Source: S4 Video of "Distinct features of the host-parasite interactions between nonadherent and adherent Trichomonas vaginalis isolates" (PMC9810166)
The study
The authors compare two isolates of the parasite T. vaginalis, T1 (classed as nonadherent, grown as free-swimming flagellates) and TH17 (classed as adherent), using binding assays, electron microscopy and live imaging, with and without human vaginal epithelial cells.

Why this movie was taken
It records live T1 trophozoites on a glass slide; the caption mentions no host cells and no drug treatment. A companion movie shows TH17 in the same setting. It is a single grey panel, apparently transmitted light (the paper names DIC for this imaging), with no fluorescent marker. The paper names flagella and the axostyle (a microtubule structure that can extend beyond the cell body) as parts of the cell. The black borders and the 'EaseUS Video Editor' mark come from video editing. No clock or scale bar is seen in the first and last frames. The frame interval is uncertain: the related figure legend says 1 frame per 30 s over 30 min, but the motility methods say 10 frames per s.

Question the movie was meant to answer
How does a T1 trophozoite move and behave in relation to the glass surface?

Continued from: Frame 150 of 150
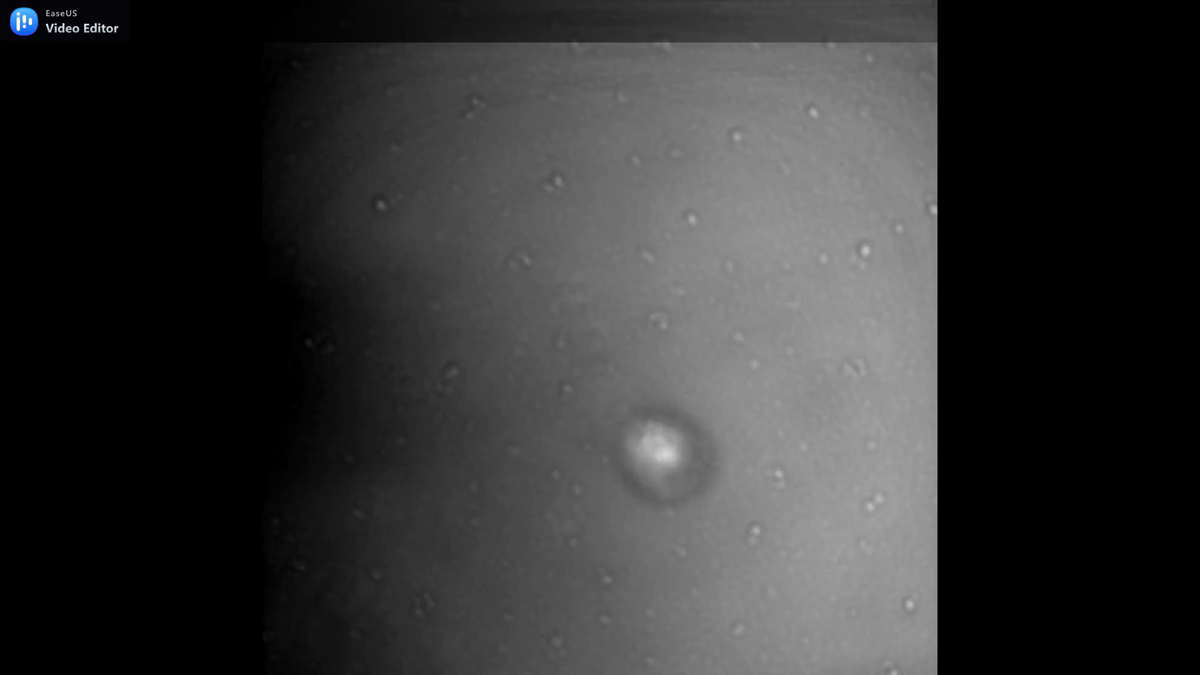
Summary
Times are frame numbers, because the frame interval is uncertain: the 150 frames hold 89 different images, and two companion movies run at about 2 s per image by their own clocks, which would make this one about 3 min. A T. vaginalis trophozoite is known to swim by beating anterior flagella, while the microtubule axostyle stiffens the body and can project behind. Here a compact T1 cell (frame 1) held the glass by its rear stalk, probably membrane over the axostyle tip, and swung, rolled and tipped up around it (frames 9–31). Flagella moved in and out of focus at the free end and probably supplied the force. The tip had let go by frame 36, caught again near frame 42 and held through frame 87. Short spikes appeared along one front flank from about frame 74. The contact slipped in steps (frames 89–102 and again near 116). The cell apparently reared nearly upright on its tip (frame 134) and came down at the same place (frame 137). By frame 139 it had probably released again, and it turned out of focus near the glass until frame 150, possibly on a hidden tether. Other defocused trophozoites passed without visible contact. No spreading lamella was seen while the cell was in focus.

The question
The movie answers partly. This T1 trophozoite mostly did not swim freely or crawl. It pivoted on a small rear contact (frames 9–31 and 44–87), which it lost and regained (36–42), dragged (89–116) and probably lost again (139). The compact body without a lamella argues against amoeboid spreading while in focus, and agrees with other work in which most T1 cells stayed oval flagellates while many TH17 cells flattened on the slide (PMC10434240). "Nonadherent" here therefore does not mean no contact with bare glass; the contact looks weak and reversible. The limits are one well-resolved cell, no side view to prove contact, no reliable speed, and uncertain release at the end. Passing cells suggest free swimming (14–19 and 52–61), covering more than a body length between many successive images, but their defocus prevents detail. A TH17 cell in a companion movie also holds by a rear stalk, on a host cell and for its whole 2 min, so rear anchoring is not special to T1; no hold time can be compared without a clock here.

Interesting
First, the rear tip may be a distinct sticky site. Its repeated holding and slipping could reflect local membrane adhesins or trapped secreted material. I am fairly confident about the holding, but not about its cause. Interference reflection or TIRF imaging, surface-coated glass and adhesin labelling could test it.

Second, flagellar pull may break the contact: the stalk lengthened by a little over half from frame 19 to 31, partly while the body was already in focus at full length, and release followed by frame 36. Confidence is moderate that the stalk extended, and low that pull caused release, since a similarly long stalk later held (47–51). High-speed imaging, raised medium viscosity and optical-trap force measurements could relate beating to release.

Third, the stalk ends in a knob (from about frame 36), later a frayed or forked tip (83–137), and spikes line one front flank (from 74). The tip could be flexible membrane drawn beyond the axostyle, or attached debris; the spikes could be filopodia or folds of the undulating membrane. I am confident that these appearances change, but unsure what they are. Live tubulin, actin and membrane labels, followed by correlative electron microscopy, would show whether microtubules reach the tip and what fills the spikes.

